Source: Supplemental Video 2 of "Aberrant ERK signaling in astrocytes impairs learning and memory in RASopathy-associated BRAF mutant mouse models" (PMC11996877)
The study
The authors use mice and human cortical spheroids carrying BRAF K499E (KE), a gain-of-function mutation found in patients with RASopathies (developmental disorders of the RAS/ERK pathway), to ask how it affects brain cells, learning and memory.

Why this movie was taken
It compares spontaneous astrocyte calcium activity in the CA1 region of hippocampal slices from adult mice. Virus put the calcium indicator GCaMP6f into astrocytes (gfaABC1D promoter); it is shown in grey and is brighter when calcium rises. Four labelled panels: top left, WT (BRAF+/+) with saline; top right, Nestin-KE (Nestin;BRAF KE/+, KE switched on in neural stem cells and so inherited by neurons and glia) with saline; bottom left, WT with dnMEK1; bottom right, Nestin-KE with dnMEK1. dnMEK1 is a dominant-negative MEK1 (K97M), delivered by virus to astrocytes (GFAP promoter) and designed to block ERK activation. Two-photon imaging is described for the paper's similar slice experiment. The legend gives 3 min of activity; no clock, frame interval or scale bar is given.

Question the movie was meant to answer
Does spontaneous calcium activity in CA1 astrocytes differ between WT and Nestin-KE mice, and does dnMEK1 in astrocytes change it in either genotype?

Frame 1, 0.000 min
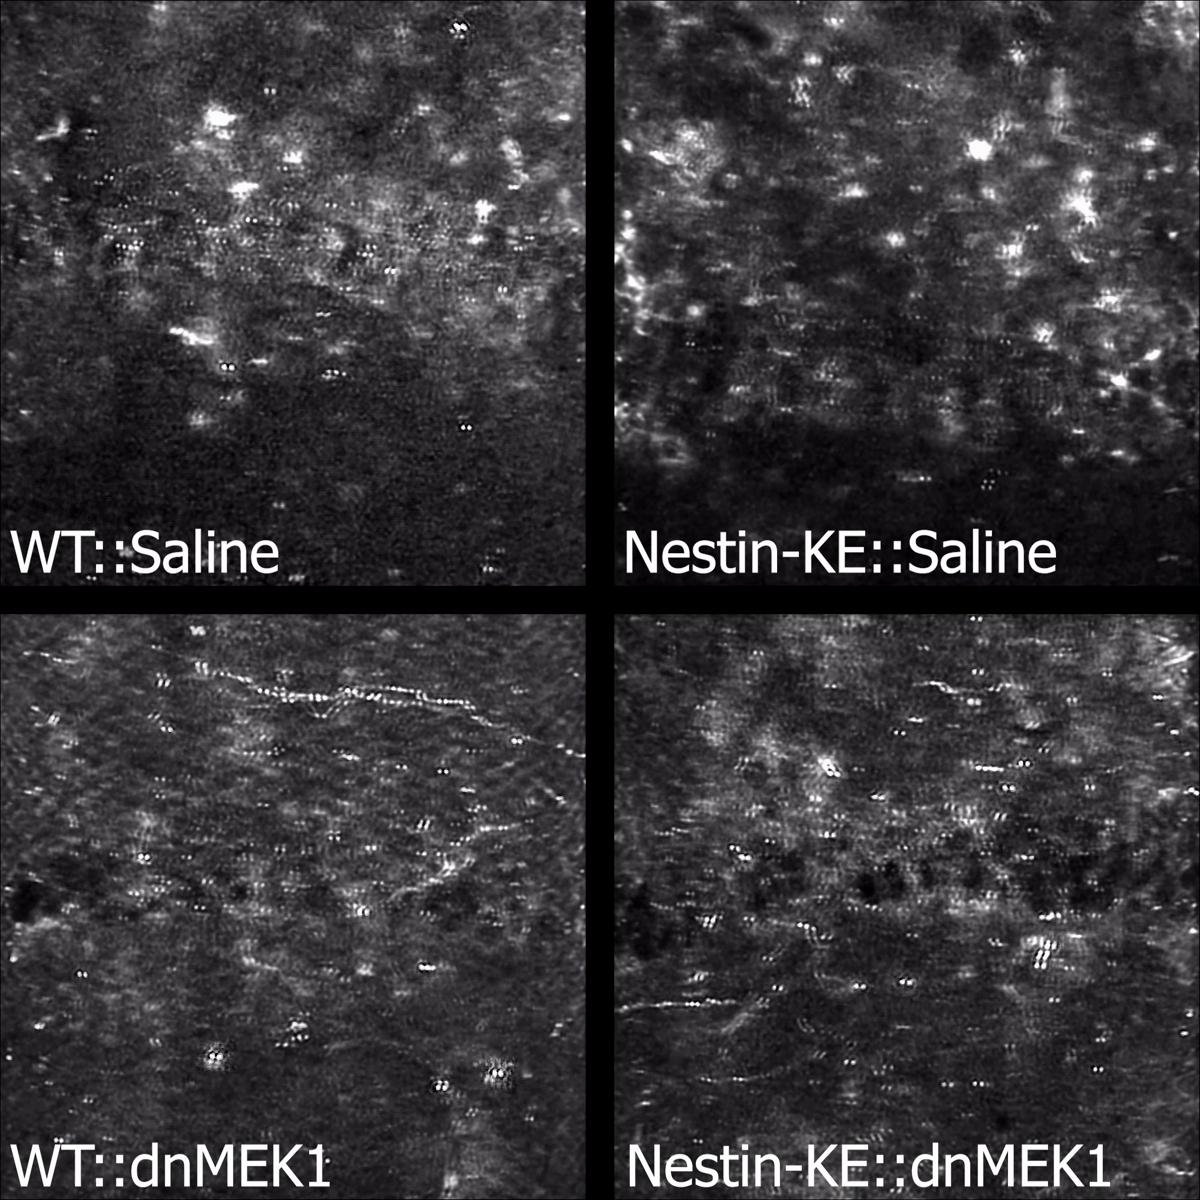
The system is the astrocyte network of hippocampal CA1, in four slices. Each astrocyte has a small soma and finely branched processes that wrap synapses and capillaries. In astrocytes generally, calcium rises when transmitters act on Gq-coupled receptors and IP3 opens ER stores, or when calcium enters through the plasma membrane. Many events stay local within processes, while fewer fill the whole cell, and they are linked to transmitter uptake, gliotransmission and blood-flow control. BRAF K499E should push MEK and ERK signalling up in neurons and glia alike, whereas dnMEK1 blocks it only in astrocytes, so a rescue would point to the astrocytes' own ERK pathway.

At this moment GCaMP6f reports uneven calcium in every slice. In WT with saline, a few somata and short process segments stand out from hazy neuropil. Nestin-KE with saline has more bright somata, some with radiating branches. Both dnMEK1 slices have fewer bright cell bodies and more punctate signal, with some long thin processes; the dark round gaps in a band are probably unlabelled pyramidal neuron bodies. One frame cannot separate active calcium events from high resting calcium or stronger GCaMP6f expression, so only change over time will show which cells are active.

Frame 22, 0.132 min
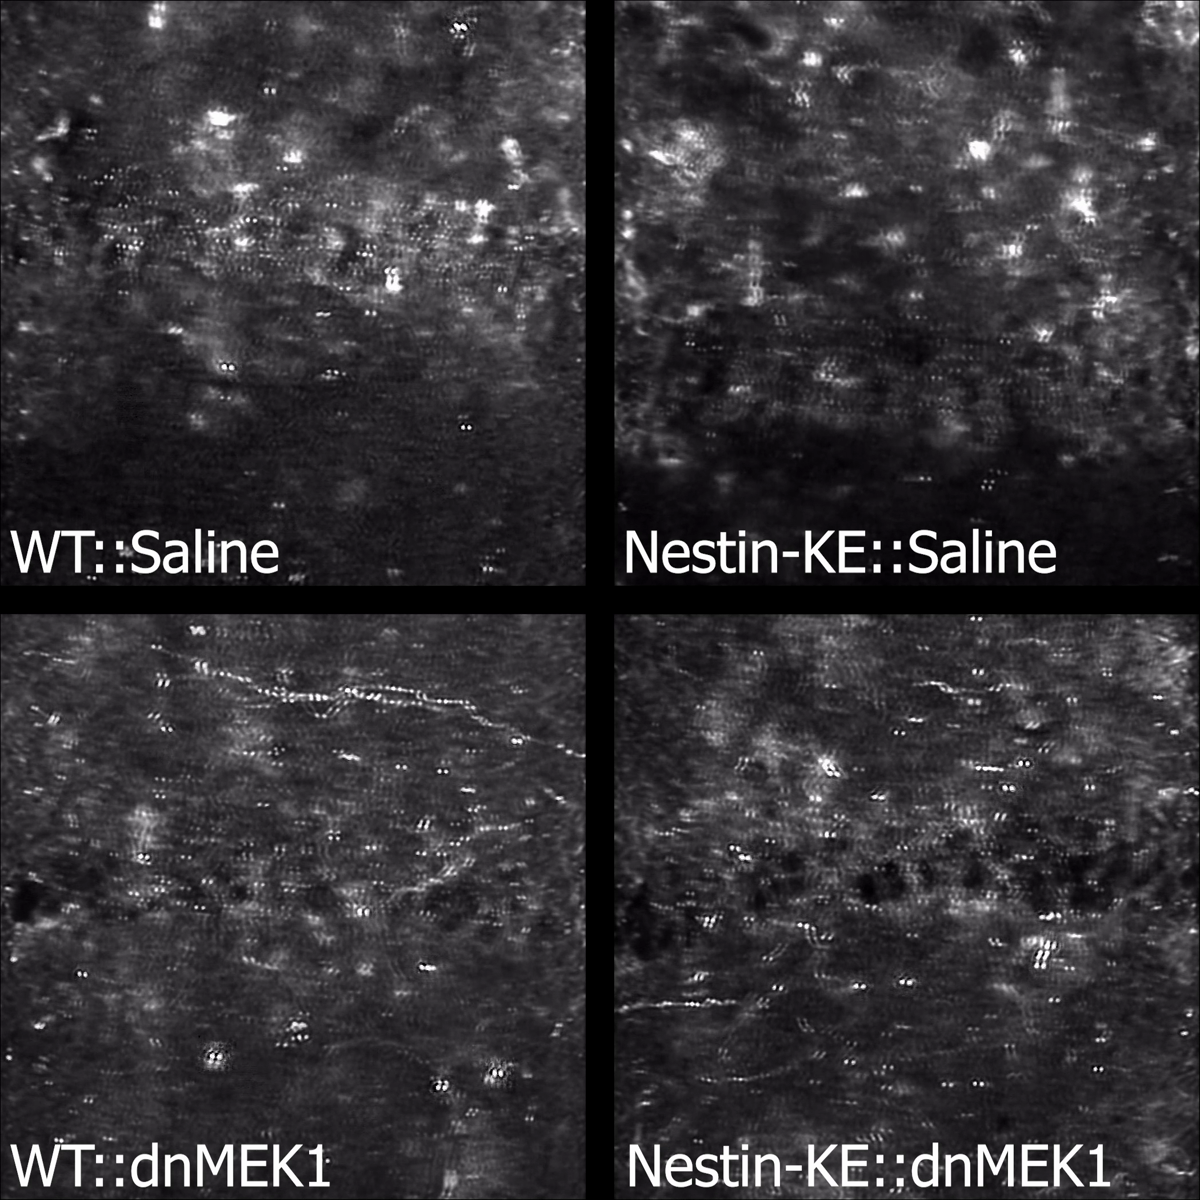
Individual astrocytes are now raising and lowering calcium on their own schedules, so part of the brightness in the first frame was activity. In Nestin-KE with saline, several sites at the left edge and a branched cell near the opposite edge lose much of their GCaMP6f signal, the branched cell falling by about half. Meanwhile a straight process lights at about 5 s, and another process brightens beside the fading branched cell. Several other somata barely change, so bleaching or a focus shift alone is unlikely, and their brightness may reflect resting calcium or expression.

WT with saline does the same on a smaller scale: an elongated structure fades as another cell lights up. These slow, unsynchronised changes fit store release followed by SERCA pumping, though the movie does not test this.

In WT with dnMEK1 one patch brightens and stays up; Nestin-KE with dnMEK1 shows little beyond a slow dimming. The long thin processes show no transients, so they are probably not calcium events; some may be neurites, since gfaABC1D vectors can also express in neurons (PMC10654773). The interval is too short to compare event rates.

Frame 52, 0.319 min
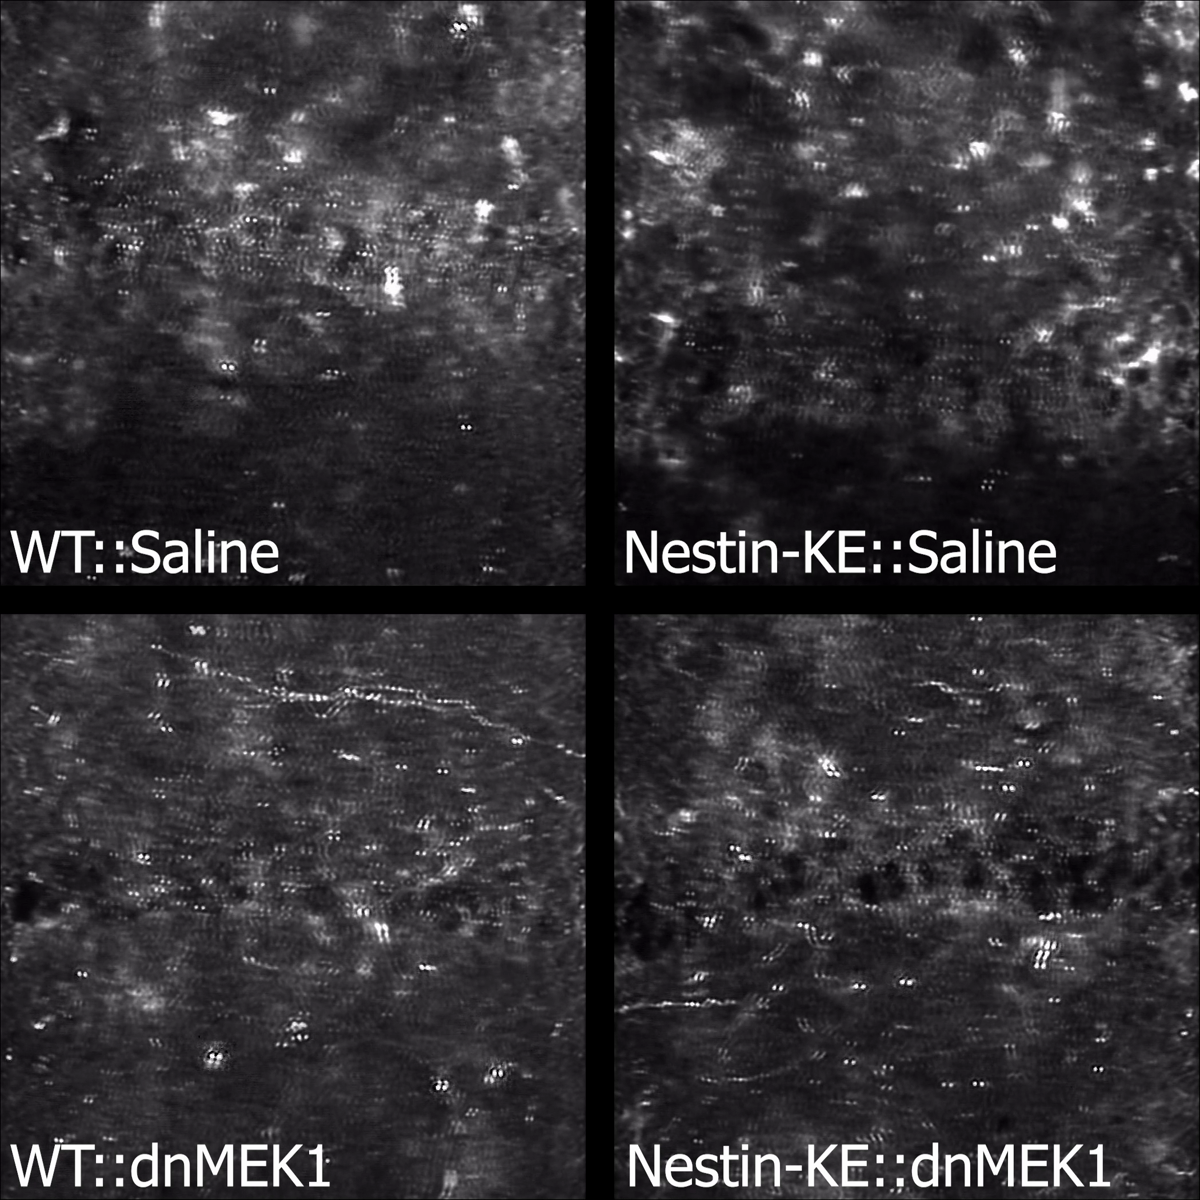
Calcium activity in Nestin-KE with saline now moves through neighbouring astrocyte territory in sequence. Near the right edge, a process brightens first and then fades as a compact spot below it lights up. GCaMP6f signal then spreads from that spot into branches curving around dark, probably unlabelled, cell bodies, and the branches stay bright as the spot dims. This order suggests a regenerative wave, probably IP3-driven store release, within one large arbor or between adjacent cells via gap junctions or released ATP. Independent events in quick succession are also possible. Elsewhere in this slice, a small soma switches on while the previously brightest one dims.

In WT with saline, one soma brightens and stays up while other patches fade, with no comparable spread. With dnMEK1, the WT patch noted earlier subsides, so it was a transient, and two other sites rise. Nestin-KE with dnMEK1 stays nearly steady. This fits lower activity when astrocyte ERK signalling is blocked, but one slice over a short interval cannot establish it.

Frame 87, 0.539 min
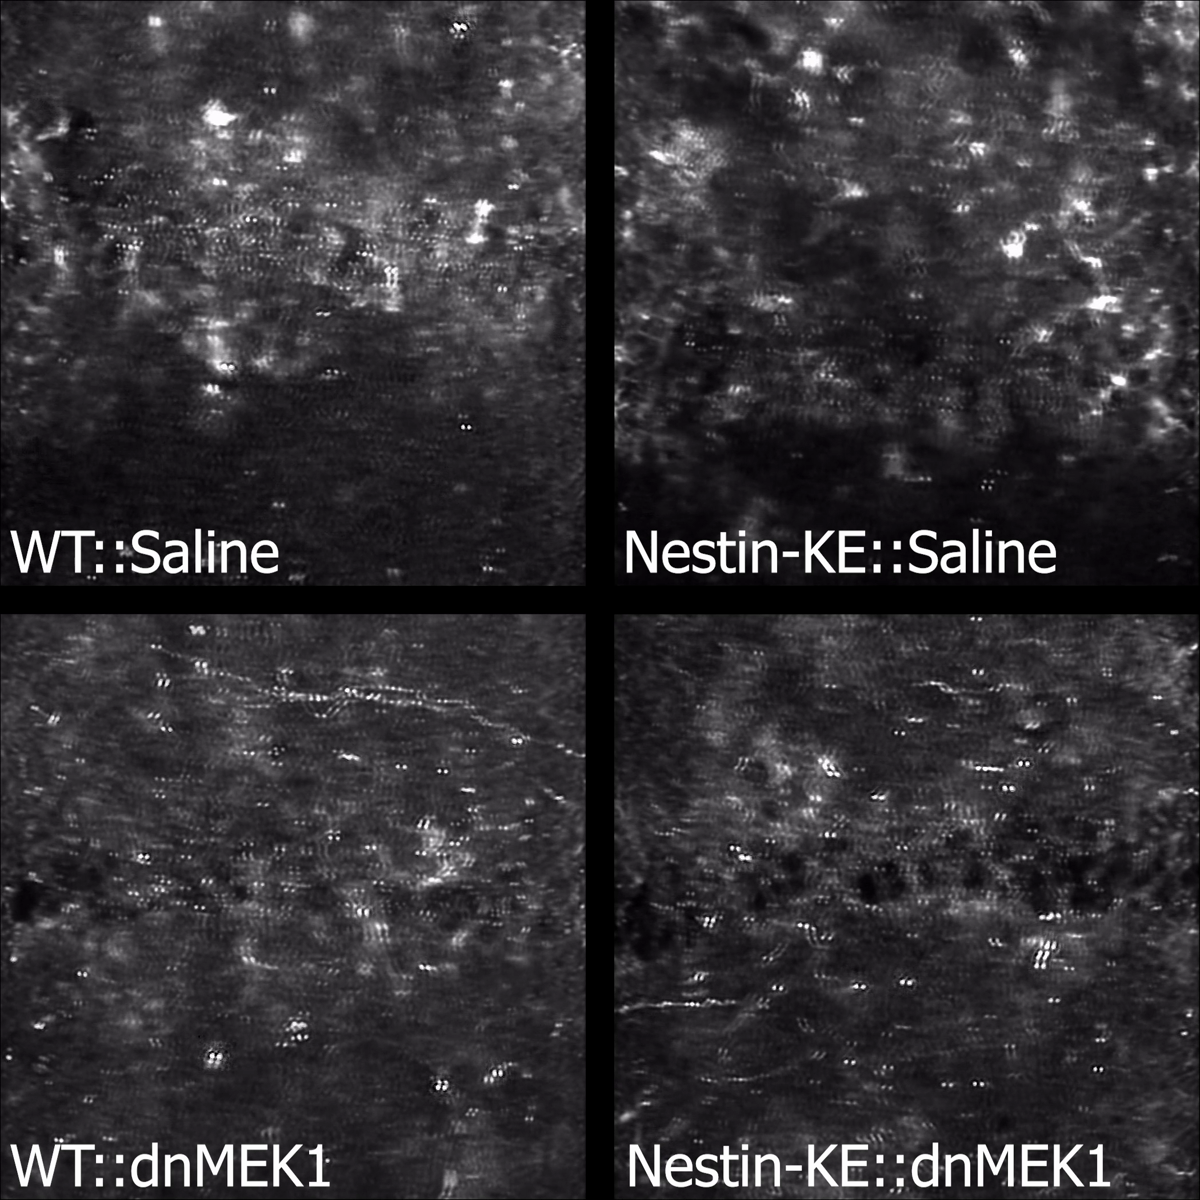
The active Nestin-KE saline territory completes one calcium event and then starts another at the same place. GCaMP6f signal leaves the compact spot, lingers in the branches and fades within about 6 s by the frame labels, while a process running away from the spot glows faintly. After a quieter spell the same spot fires again, about 15 s after its first peak, together with separate spots beside it and a nearby soma. This fits calcium clearance, probably by SERCA and plasma-membrane pumps, then renewed release from a site that has recovered, though renewed synaptic input could also restart it. The second round begins at several places at once, so it looks less like a single travelling wave, and several neighbouring cells may be firing independently.

WT with saline now also shows a broad event: a branched patch brightens at the border of the dim region while the sustained soma fades. This weakens the earlier contrast in spread between the genotypes. In WT with dnMEK1, an arbor-like patch rises over several seconds and stays partly elevated, so dnMEK1 in astrocytes does not abolish calcium release. Nestin-KE with dnMEK1 shows only a modest rise in one hazy patch and remains the quietest slice.

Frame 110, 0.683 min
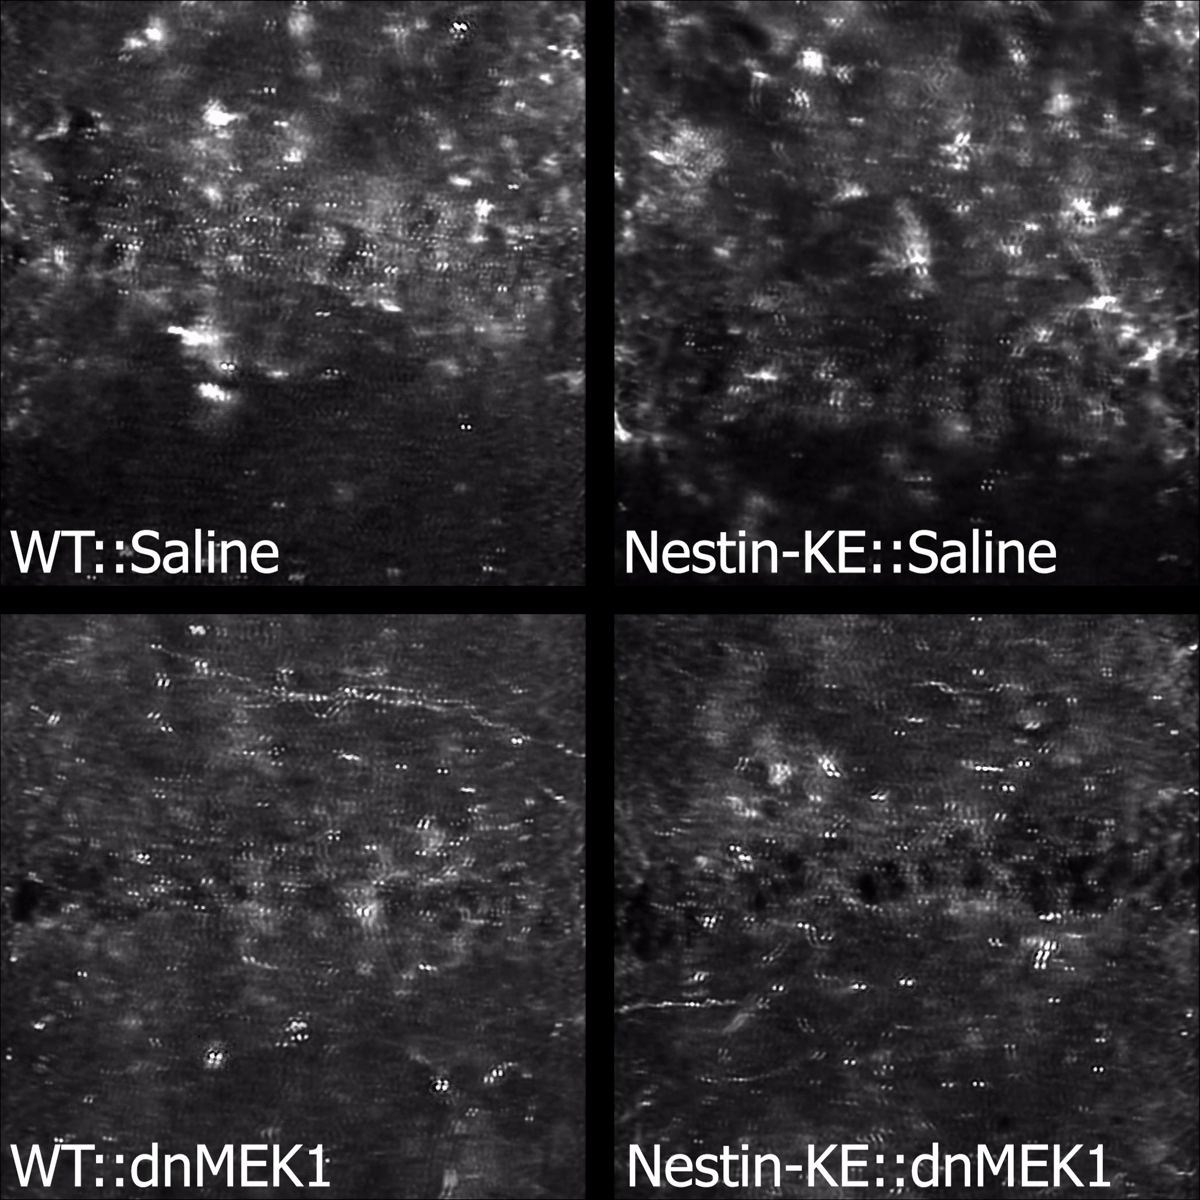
In Nestin-KE with saline, a previously quiet astrocyte near the middle of the field fires on its own. GCaMP6f first reports a compact spot, probably the soma or a main branch, then extends over about 4 s into a fan of processes that stays bright as the base begins to dim. This gradual spread fits store release recruiting more of one arbor, though calcium entry could contribute. The soma beside it fades, the right-edge territory lights its curved branches again, and a branched cell and a left-edge patch switch on later, so activity remains staggered across cells.

WT with saline stays active too: the branched patch at the dim border strengthens, along with a soma just below it. In WT with dnMEK1, the earlier arbor fades as an adjacent patch rises, possibly by local signalling or by chance. Nestin-KE with dnMEK1 now shows a clear compact transient that rises and partly subsides. Astrocytes given dnMEK1 can therefore still generate calcium events in either genotype; any effect would be on frequency, size or spread.

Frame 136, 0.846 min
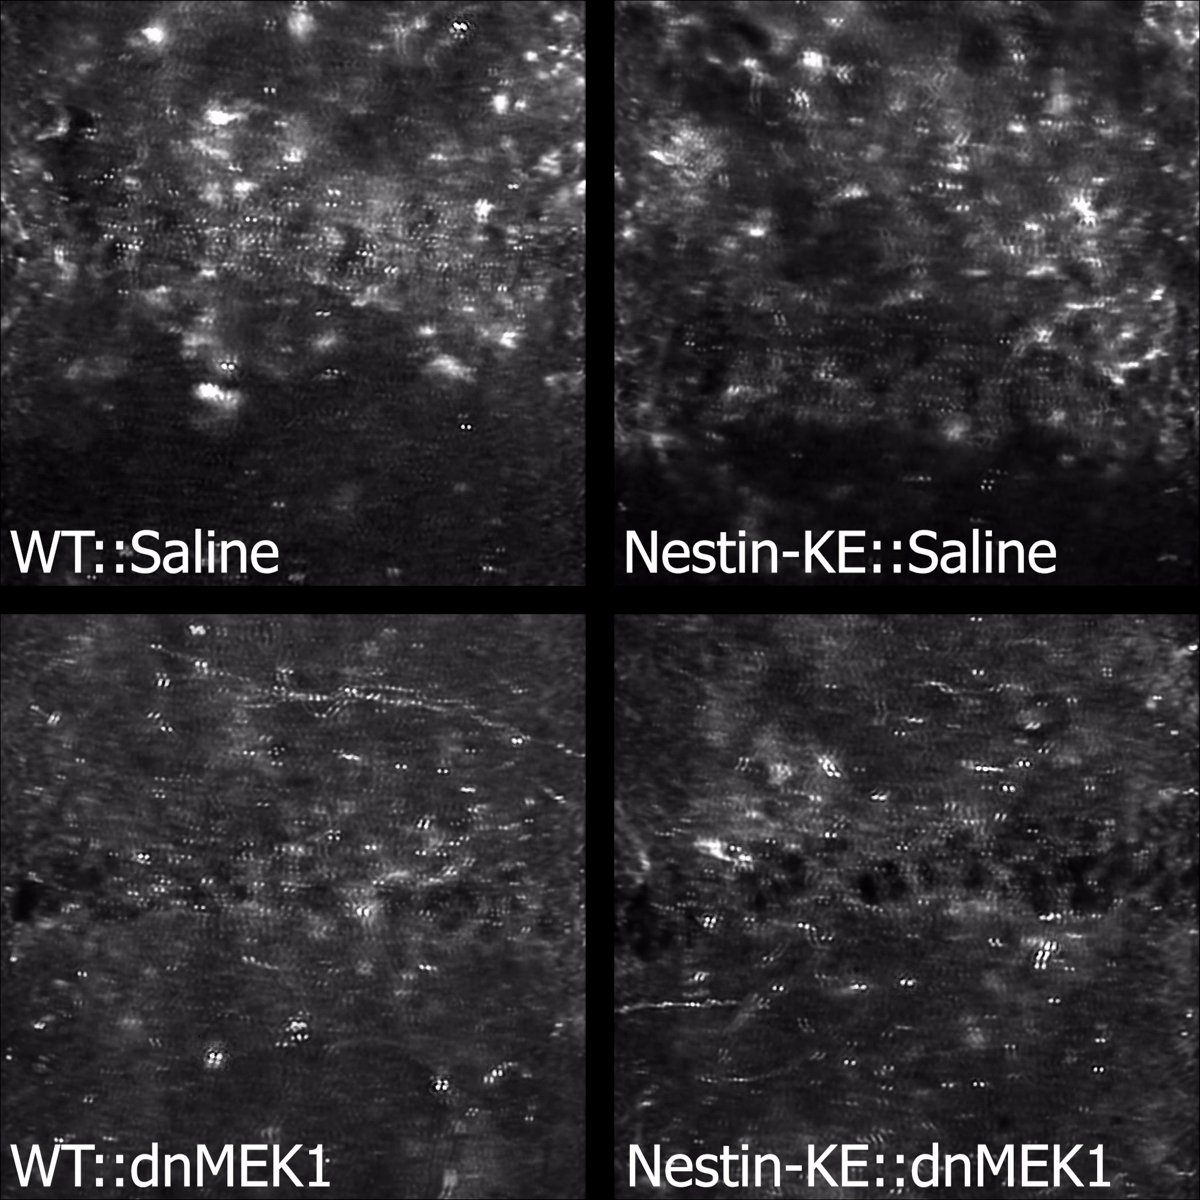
The Nestin-KE saline astrocyte that fired alone now clears its calcium. Its fan of processes fades over about 6 s, with no comparable event taking over in the tissue around it, so this event probably stayed within one cell. The fade probably follows falling calcium, but the indicator may stretch it: in ATP-stimulated HEK cells GCaMP6f faded with a 9.4 s half-time where a faster variant took 2.3 s (PMC5138832). At the right edge the earlier bright spot dims, then branches around the dark cell bodies brighten again, so this territory fires repeatedly and in changing subregions. The branched cell just above it strengthens and stays high.

WT with saline hands activity on too: the branched patch at the dim border fades while the soma below it stays bright, and new patches rise further along the border. In WT with dnMEK1, the recent patch weakens without a strong successor. Nestin-KE with dnMEK1 produces its brightest event so far, a compact, slightly elongated signal beside the probable pyramidal layer that rises in the last 3 s and is still near its peak. Strong local calcium rises therefore remain possible with dnMEK1, though few are visible here.

